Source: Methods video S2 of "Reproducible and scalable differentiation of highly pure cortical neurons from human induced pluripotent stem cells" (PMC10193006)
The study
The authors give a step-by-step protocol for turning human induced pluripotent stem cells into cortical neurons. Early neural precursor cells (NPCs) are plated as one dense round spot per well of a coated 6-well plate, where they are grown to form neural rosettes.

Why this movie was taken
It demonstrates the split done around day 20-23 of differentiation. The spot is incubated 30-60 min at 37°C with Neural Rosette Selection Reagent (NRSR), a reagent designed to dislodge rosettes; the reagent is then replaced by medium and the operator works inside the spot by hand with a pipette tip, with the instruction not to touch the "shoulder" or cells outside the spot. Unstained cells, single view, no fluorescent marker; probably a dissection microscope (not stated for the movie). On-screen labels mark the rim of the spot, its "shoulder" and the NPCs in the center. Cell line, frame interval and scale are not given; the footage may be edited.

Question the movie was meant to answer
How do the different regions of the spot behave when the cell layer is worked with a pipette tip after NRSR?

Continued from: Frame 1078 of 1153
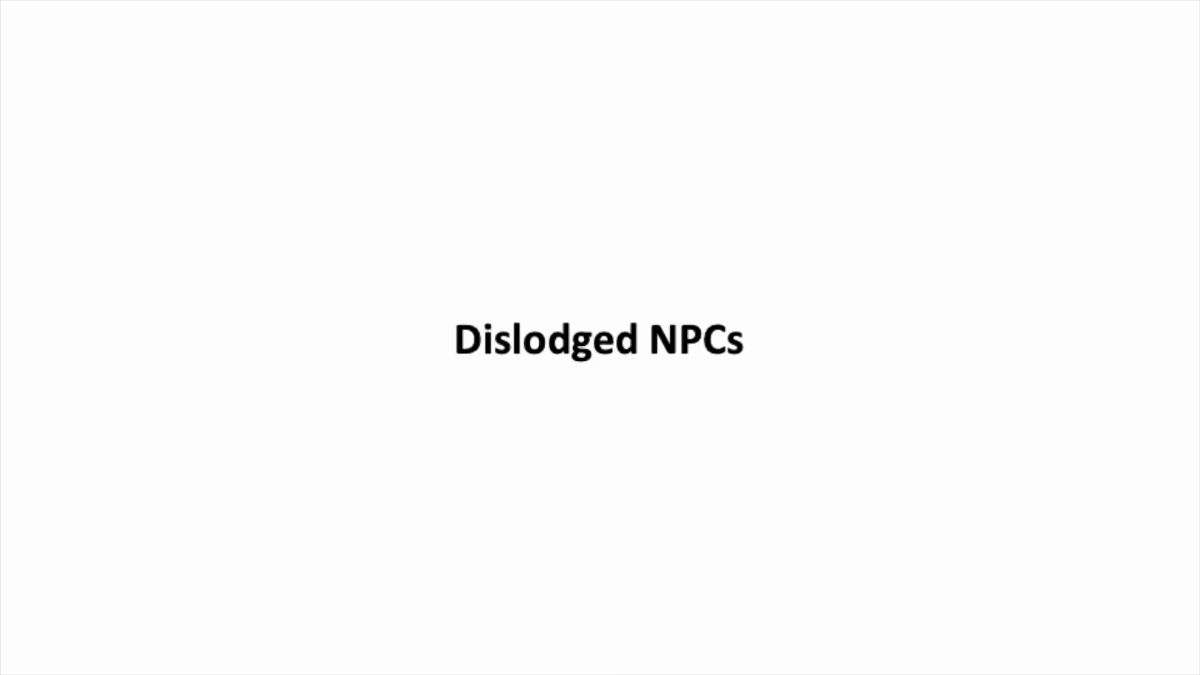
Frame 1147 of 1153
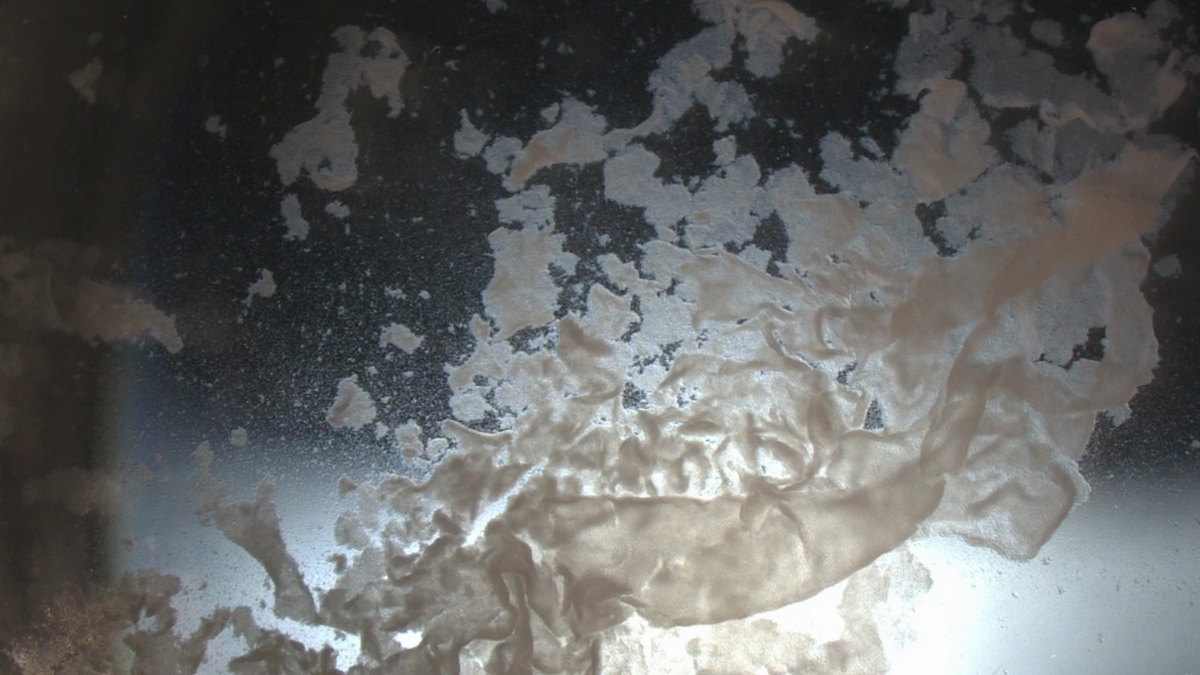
The NPCs end up mainly as connected tissue, so cell–cell cohesion largely outlasted both NRSR and the tip work. Broad sheets lie crumpled and overlapped, with thick, smooth folds that bend without breaking, as expected if junctions hold while matrix attachment fails. Cohesion has limits, though: thinner, flatter sheets have torn into jagged plates and islands of many sizes, with ragged holes. Dense specks between them are probably single cells, small clusters or debris. More material may have been shed than the sparsely speckled strips earlier suggested, but the magnification of this view is unknown.

The pieces keep their positions relative to one another while the whole view enlarges evenly, as in an edited zoom on a still picture. This view therefore cannot show which are free and which still touch the dish. Rosettes cannot be identified reliably in the folds; their survival remains an inference from intact tissue pieces. No intact shoulder is recognizable here, and this could be another spot, so its final attachment is not shown. Its firmer anchorage still rests on the earlier views, where it kept its outline but was deliberately spared direct loading.

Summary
Cell–cell junctions hold the NPC sheet together while matrix adhesion holds it to the dish; NRSR presumably weakens the second more than the first. At frame 103 the center, dotted with probable rosettes, lay flat but was already separated from the shoulder by a ragged cleft along most, not all, of their visible boundary. By frames 463–505 the tip, following this cleft and extending it, had freed the central margin, which folded inward. From frames 730 to 889, pushing peeled margin and then interior of the same spot as connected, pleated tissue, leaving nearly bare dish. Between frames 892 and 943 the freed tissue was repeatedly pulled and partly relaxed while staying linked to the flat layer, despite a local tear. Another broad sweep by frame 1015 gathered more of the layer into a lobed roll; by then the center covered roughly 10% of the view, down from about 57% at frame 505. The rest of the release was not shown. At frame 1147 the tissue appeared, in what is probably a still picture, as crumpled sheets, torn islands and dense specks. The shoulder kept its outline whenever it was in view, though it was loaded only indirectly, through a shred on its lip (frames 463–505).

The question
The movie answers partly. The central NPCs clearly detach when pushed, as cohesive sheets that fold, roll and sometimes tear rather than mainly dispersing into single cells (frames 463, 730–1015 and 1147). They separate from the shoulder along a line already mostly open at frame 103. The shoulder stays in place as a coherent band beside the widening gap (compare frames 103, 892 and 913), with shreds still clinging to its edge; its lip did not move even when one shred was drawn out toward the tip. However, the operator deliberately spared it, so its stronger anchorage is suggested rather than tested. The rim also looks undisturbed but was not worked. There is no untreated control, so NRSR's contribution cannot be isolated, and rosette integrity after release is unresolved.

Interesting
First, the cleft follows the center–shoulder boundary before any tip is shown, small pits crowd its central side, and it fades out where center and shoulder still meet (frame 103). This could mark a step in adhesion, tension or cell identity. In other iPSC cultures, NRSR selectively detached rosettes, and the cells around rosettes had neural-crest-like morphology [PMC4148335]; whether the shoulder is such a population is unknown. I am moderately confident the cleft precedes handling. Time-lapse during NRSR without a tip, plus staining for laminin, integrins, N-cadherin, PAX6 and SOX10 across the boundary, would test this.

Second, freed tissue springs partway back between strokes while ridges fan into the attached layer (frames 892–943). The sheet may store elastic tension through actomyosin and junctions, but untouched scraps also sway, so fluid flow contributes; confidence is low. Tracer beads, and recoil measured with and without blebbistatin, would separate these.

Third, a few scraps and specks stay on cleared dish through repeated strokes (frame 913). They may be locally better-anchored cells, perhaps of another type, or simply torn remnants or debris. I am fairly sure they persist, unsure of their identity. Viability dyes and staining for PAX6, SOX10 and DCX would help.

